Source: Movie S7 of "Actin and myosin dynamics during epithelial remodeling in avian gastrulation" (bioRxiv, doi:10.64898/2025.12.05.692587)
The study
The authors made transgenic Japanese quail lines reporting actin and myosin, and use live confocal imaging of embryos cultured outside the egg to follow how cells of the epiblast (the surface epithelium of the early embryo) behave before and during gastrulation.

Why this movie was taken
It is a large-scale view of the central epiblast from stage EGK XI to stage HH 3, in an embryo for which no drug treatment is mentioned. Earlier work had proposed that single cells leave the epiblast at scattered positions, and the authors wanted a wide field in which to look for such events. Single panel. Magenta is Myosin-tdTomato (chicken myosin regulatory light chain MYL9 fused to tdTomato), expressed under the human ubiquitin-C promoter. A double-headed arrow gives the anterior–posterior axis at the start (anterior to the right); a white line labelled "Primitive streak" marks its position at the end. One frame every 3 min 19 s; printed clock in hour:min:sec, from 00:00:00 to 10:13:35. Scale bar 100 µm.

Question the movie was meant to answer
How do cells and apical myosin behave across the central epiblast over this period, and do individual cells leave the sheet; if so, where, when and how?

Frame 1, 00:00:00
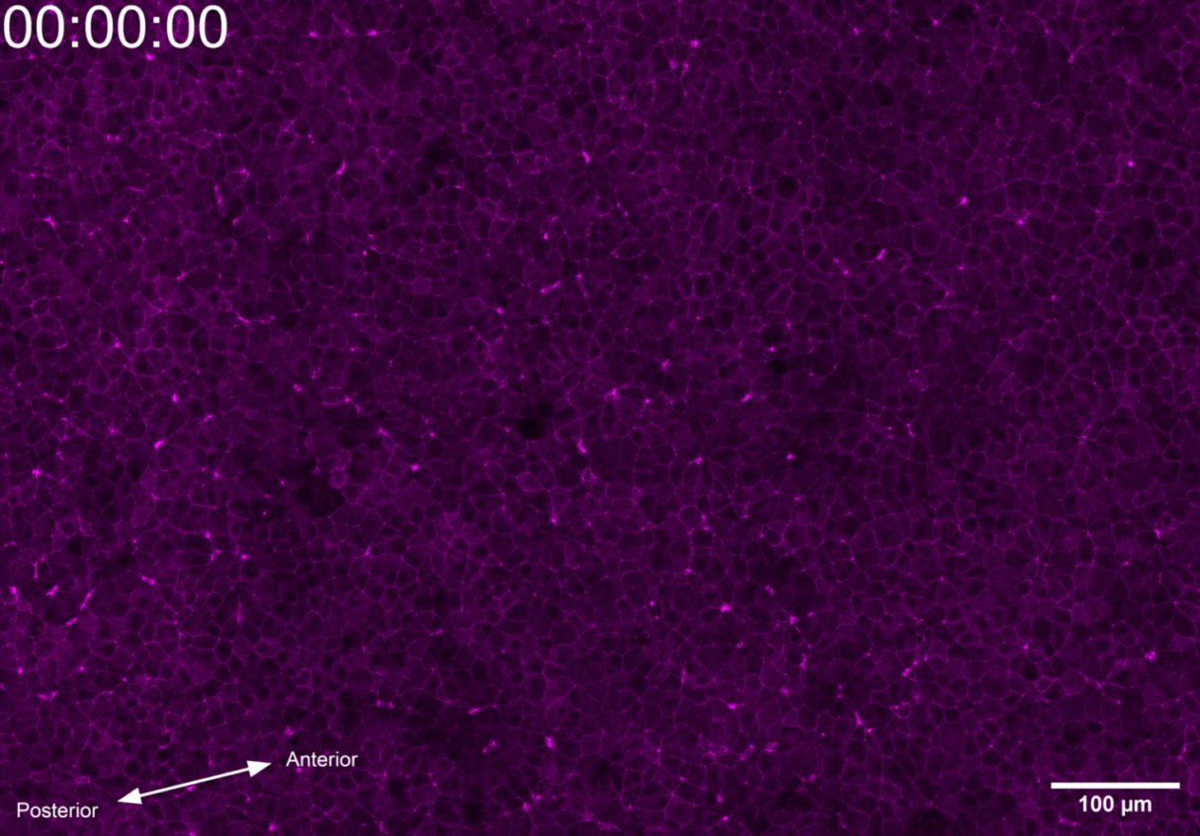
The epiblast is a one-cell-thick epithelium that will supply all the tissues of the embryo proper. Its cells are joined near their apical surfaces by adherens junctions, lined by actin and non-muscle myosin II. Tagged regulatory light chain reports where myosin accumulates, though not directly how much force it makes. From other work in avian embryos, myosin-driven junction shortening, cell intercalation and frequent divisions let this sheet flow and build the primitive streak, where cells later constrict apically and ingress. The open question is whether single cells also leave elsewhere beforehand, as in the scattered polyingression proposed to supply the hypoblast [PMC7511600].

At EGK XI the sheet is continuous and still pre-streak: myosin outlines a mosaic of polygonal apices, typically about 16 µm across (most between 11 and 22 µm), with no axial band or groove and no obvious difference between posterior and anterior. Most junctions carry only thin, weak myosin, suggesting modest, evenly shared contractility. Against this, isolated cells or contacts hold intense myosin as short bars and compact spots, scattered over the whole field. The bars are probably cytokinetic rings or newly formed daughter–daughter contacts; some spots could be midbodies, shrinking junctions or very small apices of departing cells. A single frame cannot separate these; their fate over time can. Larger apices with faint outlines may be cells rounding for mitosis, but that too needs following.

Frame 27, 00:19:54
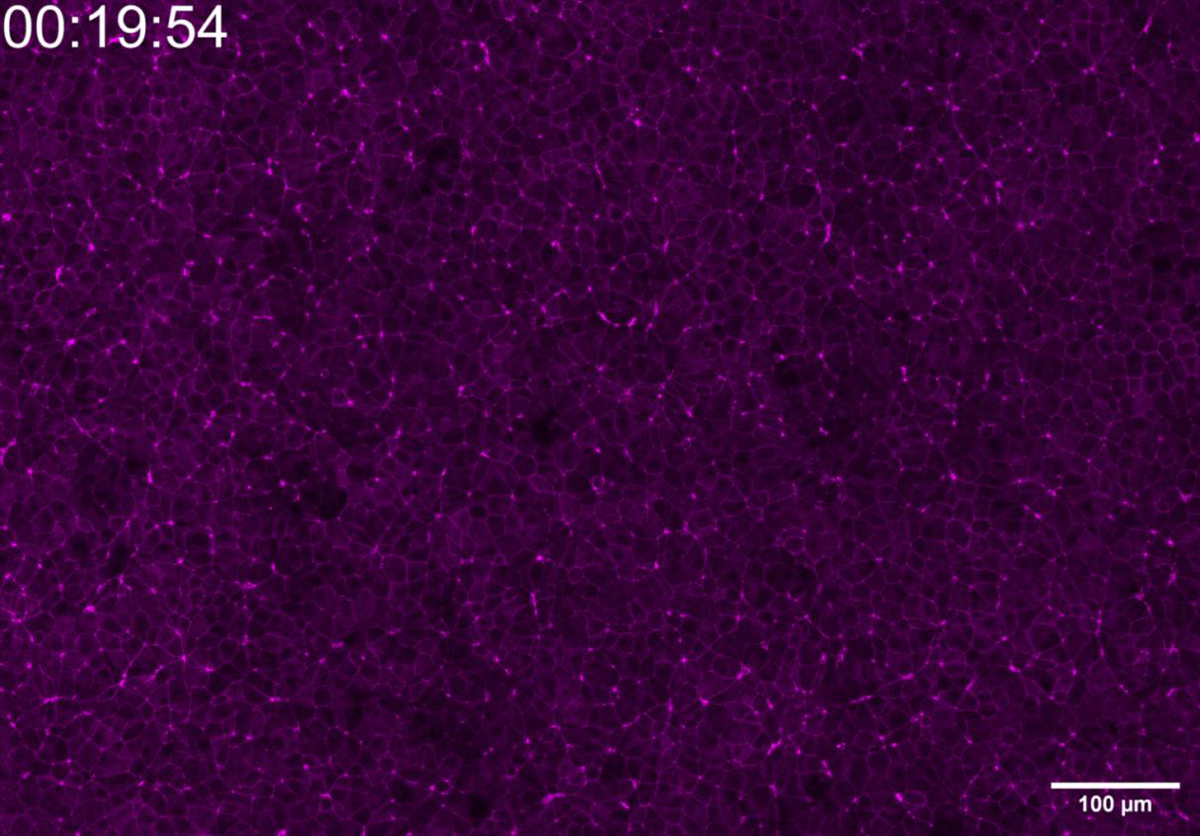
Myosin is concentrating at many more points in the sheet, and at this stage the activity is brief, local and spread over the whole field. By 6 min, short intense bars had multiplied, and by 20 min compact spots at junctions and vertices are more numerous. Most of the bright contacts seen at the start have been replaced by others. Turnover within minutes fits contractile pulses, shrinking junctions or cytokinesis. Some bars may be rings closing down to midbodies, but individual ones cannot be matched across these gaps. Posteriorly, a few junctions appear to radiate from bright points, hinting at local pulling.

The near-simultaneous rise could be a tissue-wide increase in contractility, but warming or settling at the start of imaging, or a small focus shift, could also contribute. The tissue has barely moved: recognisable patches shift by only about 10 µm. No axial band has formed, and no cell can yet be shown to leave; a bright spot alone is not evidence of ingression.

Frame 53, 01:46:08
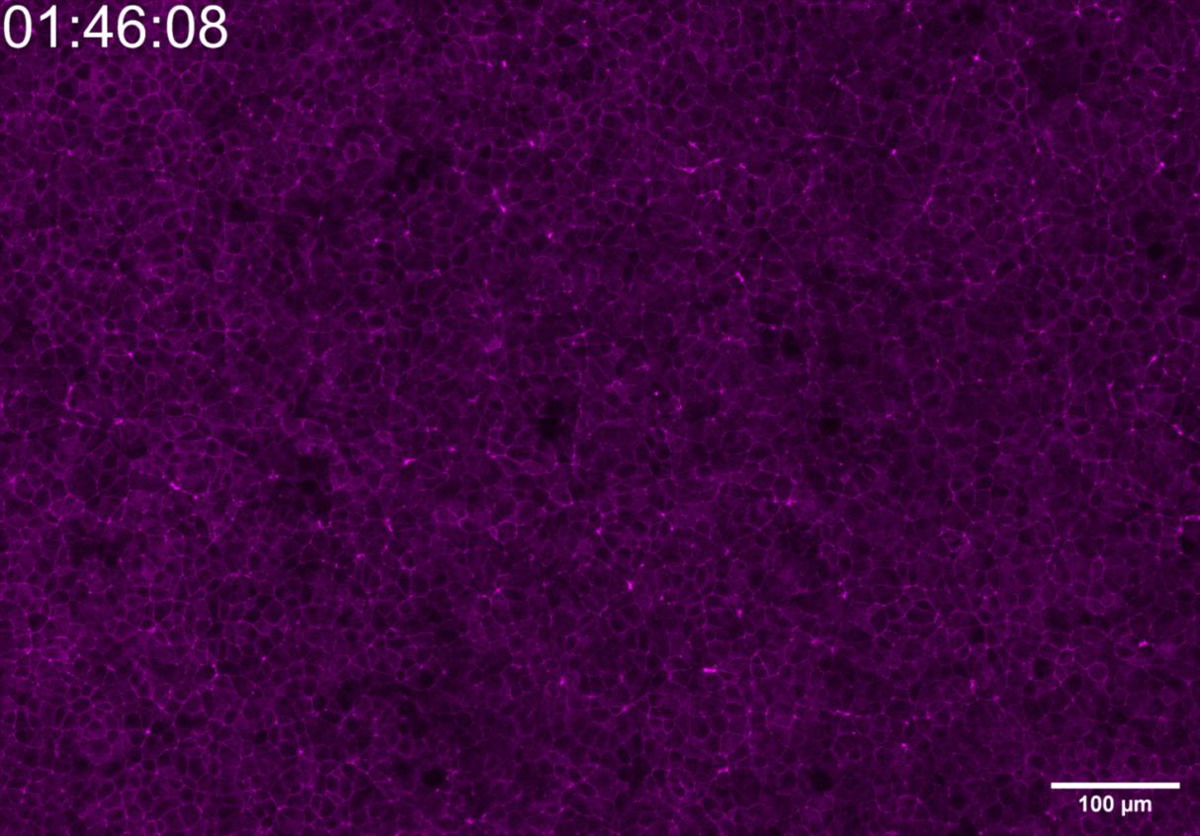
The epiblast has settled from a burst of scattered myosin accumulation into a quieter, more even state. Bright foci stayed plentiful until about 33 min, thinned by 50 min and were mostly gone by about an hour. Since then only isolated bars and spots have appeared, in changing places. Thin junctional myosin still outlines a closed mosaic of apices, so focus loss alone is an unlikely explanation.

A rise and fall shared across the whole field makes the earlier burst look like a passing response rather than the start of a sustained build-up of contractility. Recovery from mounting or warming, or a partly synchronous round of divisions, could explain it; this is a guess. The remaining bars probably include cytokinetic contacts.

Losing the foci did not leave obvious gaps or clusters of shrunken apices, so most were probably not departing cells, though single exits could be missed here. The few dark patches persist with little displacement, so large-scale flow remains slight, and no streak-like band has appeared.

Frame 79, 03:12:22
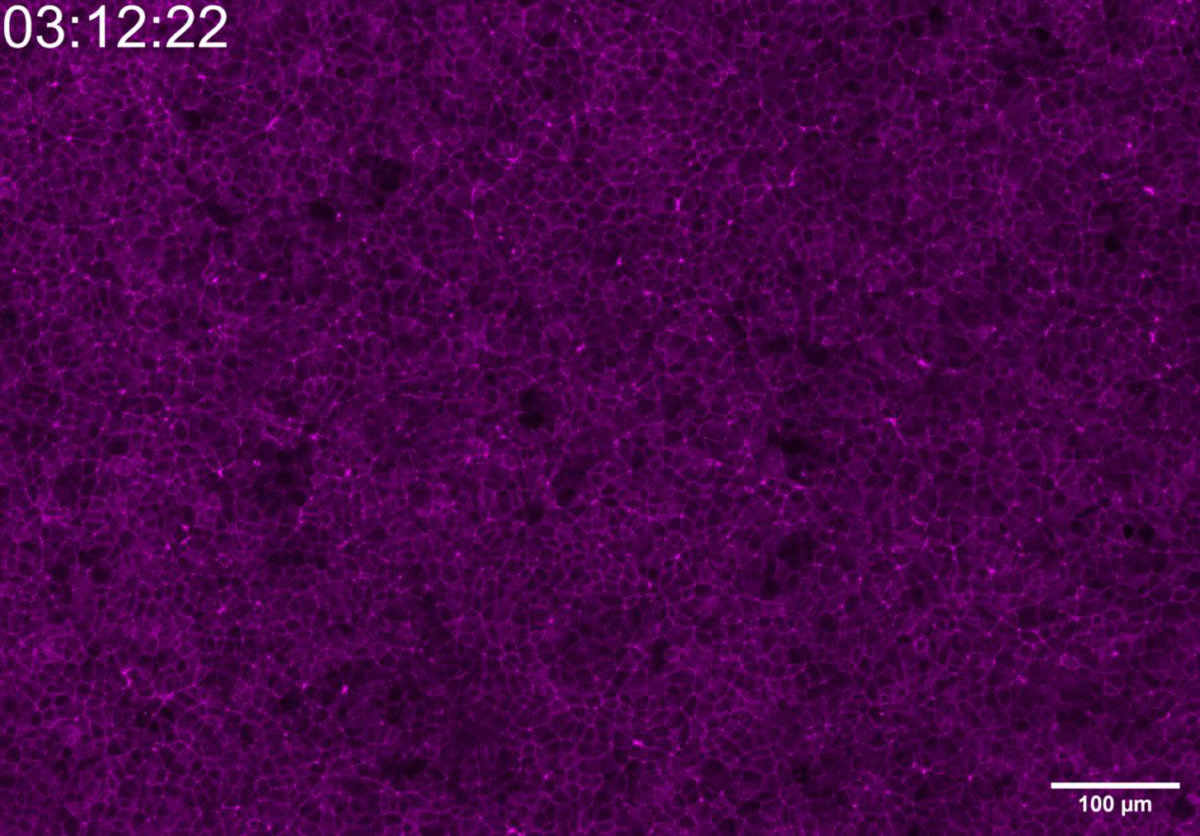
A single cell is closing its apex within an otherwise intact epiblast, well before any streak is present. Just anterior to the centre of the field, one apex already smaller than its neighbours carries a brighter myosin outline; it narrows from about 6–8 µm at 02:00 to about 4 µm by 02:20, and by 03:05–03:12 it is a compact, myosin-bright point at a vertex between larger neighbours. The authors enlarge this same region and follow this cell as an early ingression (Movie S8). Myosin on a steadily shrinking perimeter is what apical constriction predicts, but the cell body is out of view, so departure beneath the sheet is not itself seen.

The sheet around it is beginning slow, coherent movement posteriorly, by about 25 µm near the anterior edge, 15 µm in the centre and 10 µm posteriorly. This graded displacement is hard to explain by embryo drift alone and suggests mild shortening of the tissue, though a tilt or local settling could mimic some of it.

Junctions are slightly brighter across the whole field, but so are cell interiors, so reporter build-up or better focus is as likely as a rise in contractility. Most other bars and spots still come and go within one or two sampled time points, as expected if many are cytokinetic contacts. No streak is evident.

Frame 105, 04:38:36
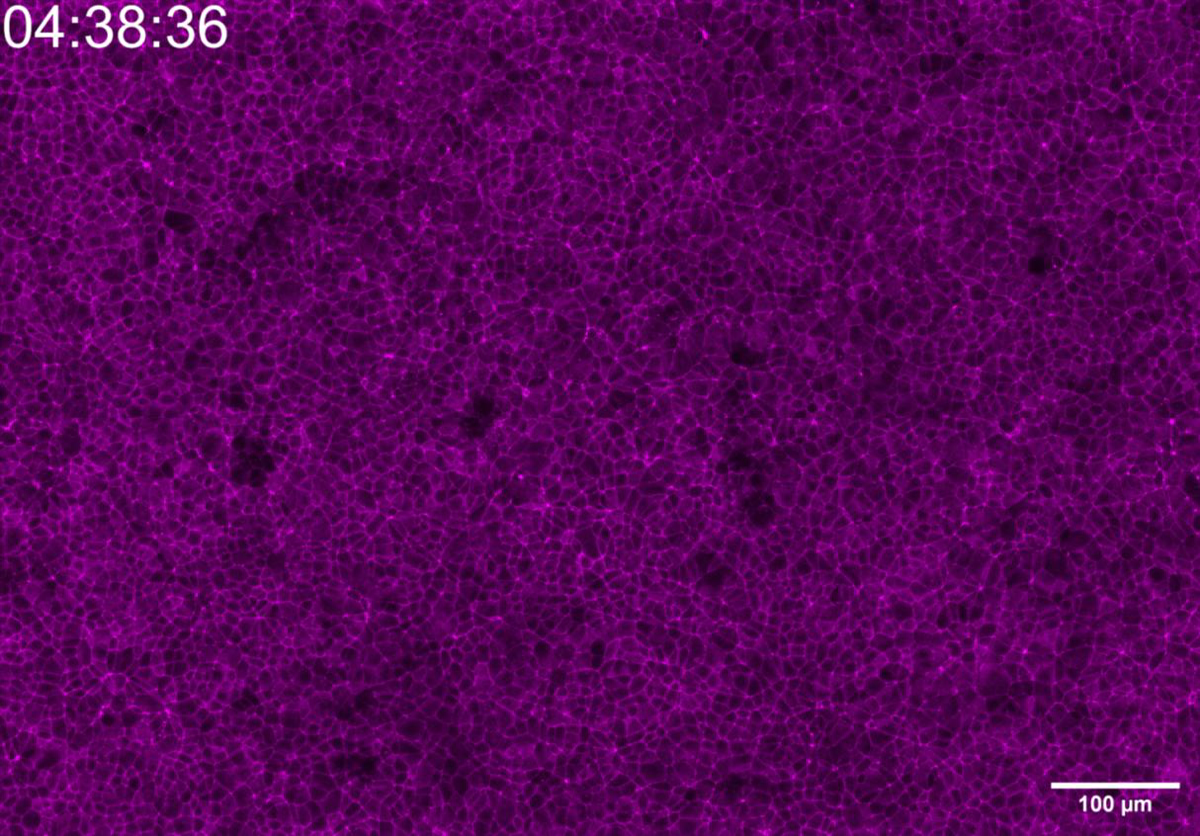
The constricting cell just anterior to the centre is losing its last apical trace. Its apex persists as a myosin-bright point at a vertex, carried along with its neighbours, until about 04:00–04:15; it can then no longer be found, and the neighbours meet over the site. This cell therefore takes about three hours to go from a small, myosin-outlined apex to none, consistent with the slow early ingression the authors describe for it (Movie S8), although death or extrusion cannot be excluded from the apical surface alone.

The epiblast's posteriorward flow is speeding up. Cells have moved about 55–60 µm near the anterior edge, 45 µm in the centre and 30–40 µm posteriorly. The tissue shrinks by roughly 3–4% both along the anterior–posterior axis and across it, and apices narrow from about 14 to 12 µm, so this is a nearly even apical contraction rather than convergence along one axis; continued division may add to the crowding.

Nearly every apex is now crisply outlined, while intense bars and spots stand out less. Cell interiors brightened almost in step with junctions, so reporter build-up explains most of the rise. Further anterior, junctions converge on another myosin-rich vertex from about 03:30 to 04:00 and then relax; no cell demonstrably left there. Faint cell outlines within some dark patches argue against their being holes left by ingression. No streak-like band is evident.

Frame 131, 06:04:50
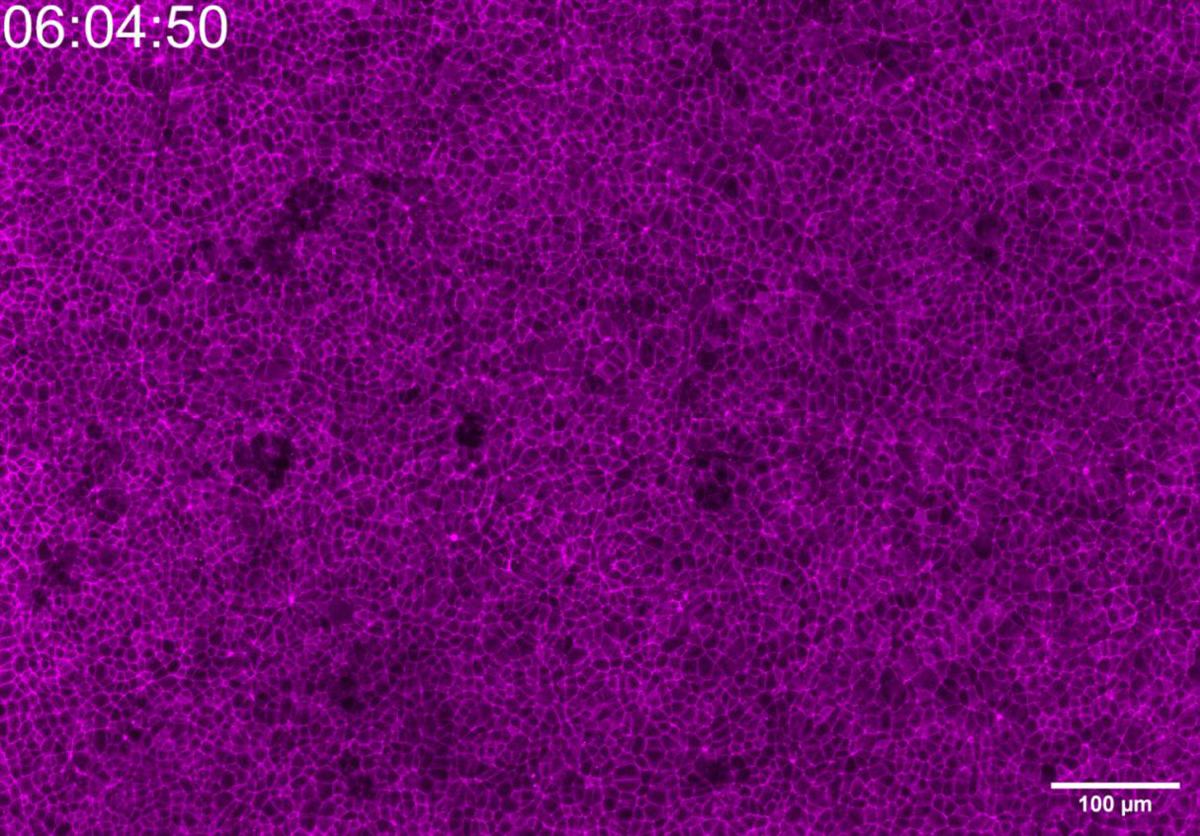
The epiblast reverses its flow, and the reversal sweeps from posterior to anterior. Cells at the posterior edge turn anteriorly at about 05:15–05:20, those in the centre at about 05:35–05:40, and those near the anterior edge only come to rest at about 06:00. Over the interval posterior cells end up about 15–35 µm further forward while those near the anterior edge have moved about 40–45 µm back. The sheet therefore shortens along the anterior–posterior axis, by roughly 9% overall and 12–13% in the posterior half, with little lateral change. Opposing movements rule out simple drift. A turn that starts at the posterior edge suggests that posterior tissue, partly outside the field, has begun to push forward, rather than that the visible tissue is drawing itself together.

Apices are now narrow everywhere, about 12 µm across, as the shrinking sheet crowds its cells. Since about 05:50 posterior cells have also become brighter than anterior ones, and their apices are slightly the smallest. Compression there could concentrate myosin, or contractility could be rising; uneven focus may add to the contrast. This probably marks the approach to streak formation, but no discrete band is visible.

One large, weakly outlined posterior apex dwindled over about 40 min without a clear myosin ring, and bright compact spots appear within two low-myosin patches from about 05:20. Division, neighbour spreading, cell death or exit are all possible, so none of these is a proven ingression.

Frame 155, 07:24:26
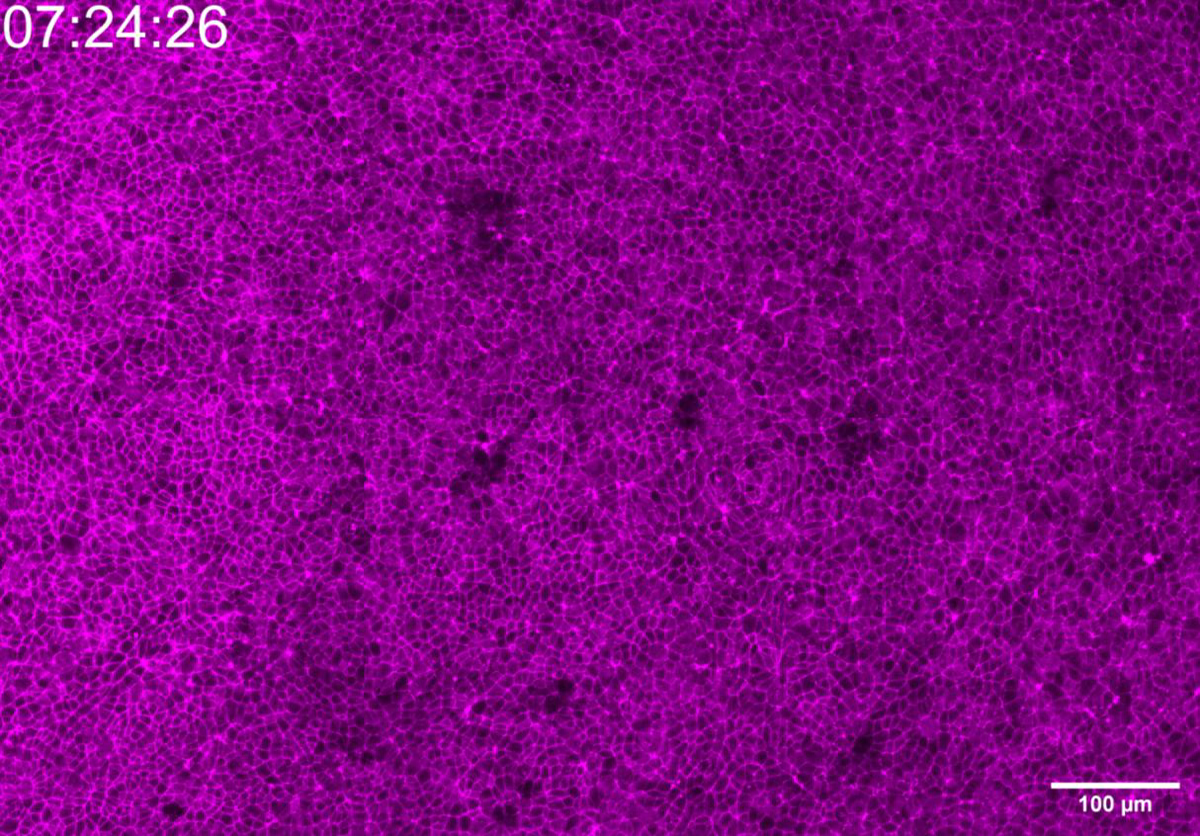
The whole epiblast in view is now moving anteriorly, with posterior tissue pushing into a more slowly yielding anterior half. Cells advance about 135–175 µm posteriorly, 110–160 µm in the centre and only 70–95 µm near the anterior edge, fastest around 06:45–07:00, at close to 145 µm per hour posteriorly. Spacing within the posterior quarter hardly changes, whereas the centre and anterior half shorten by roughly 15% along the axis and begin to widen by 7–10%. Compression is therefore concentrated ahead of the advancing tissue, which starts to spread sideways as it is squeezed.

A domain of strong junctional myosin is evident at the posterior edge by 06:31, and its front at first moves forward at about the speed of its cells. Much of that early advance is therefore probably transport of myosin-rich cells from outside the field. Followed cells also brighten as they move, posteriorly and anteriorly, so local increase or reporter build-up adds to it. Apices in the domain are the smallest in the field, so crowding may contribute to its intensity. Such flow fits early streak extension, but this domain is broad, without a groove or discrete band.

Dark patches shear and partly fade, but no single-cell exit can be followed.

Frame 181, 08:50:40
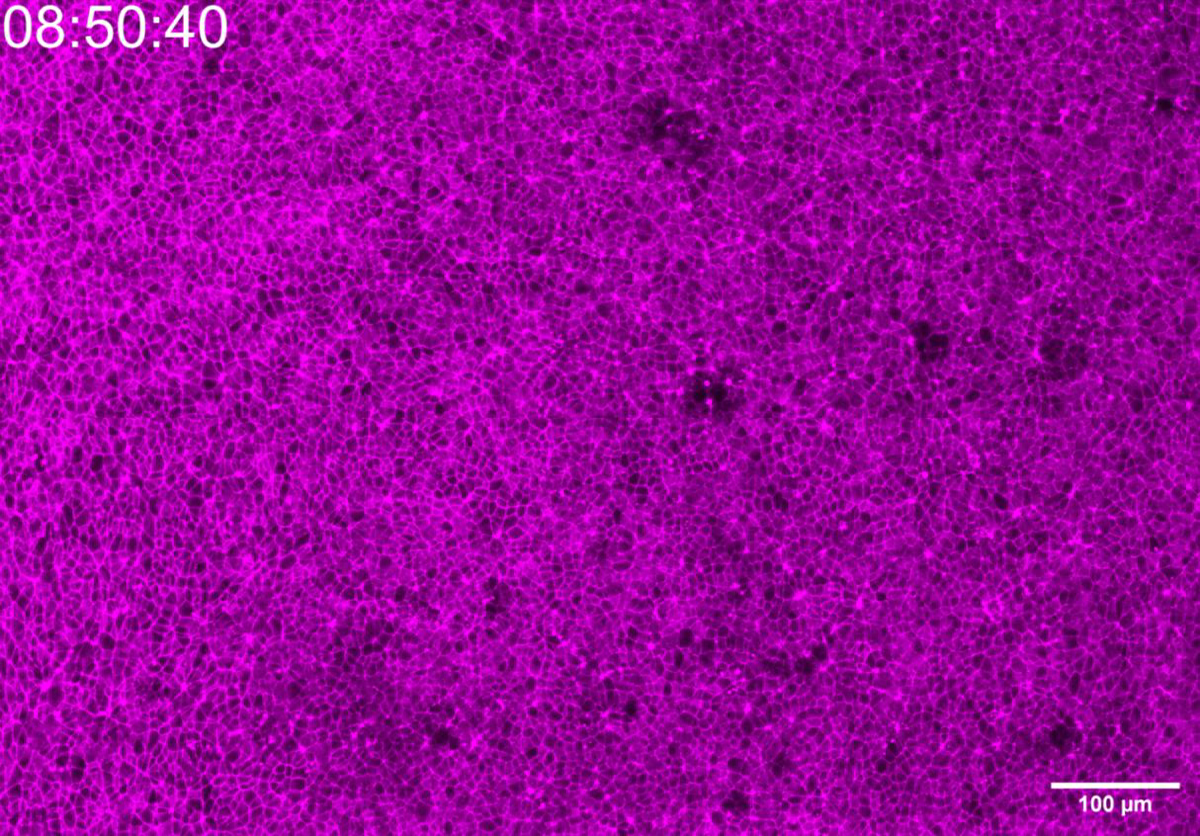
The epiblast is still streaming anteriorly, at a fairly steady pace, and its anterior half is now spreading sideways strongly as well as being compressed. Cells advance about 150–220 µm in the posterior and centre and 125–155 µm near the anterior edge, so the anterior tissue has largely been recruited into the flow. Tissue on opposite sides of the anterior half moves apart laterally by roughly 13–18%, more than in the preceding interval and not explained by drift, while the posterior flanks draw inward by about 8%. Flow that converges behind and diverges ahead fits the paired vortices known to accompany streak extension [PMC7511600], although no full vortex is visible.

Strong junctional myosin now reaches the central epiblast. The cells there have travelled from the posterior half, but they also brightened on the way, interiors along with junctions, so transport and a rise within the cells both contribute. From about 08:07, posterior-edge apices form a coarser mosaic, many elongated laterally, with scattered dark apices among bright junctions. Lateral elongation is confined to the posterior part and suggests tension across the axis; in chick, myosin cables there run perpendicular to the midline [PMC7511600]. This may be tissue nearing the streak, but no groove is evident.

Two dark patches hold bright compact spots, more obvious after 08:07. These could be small constricted apices, midbodies or dying-cell fragments; none can be followed to an exit.

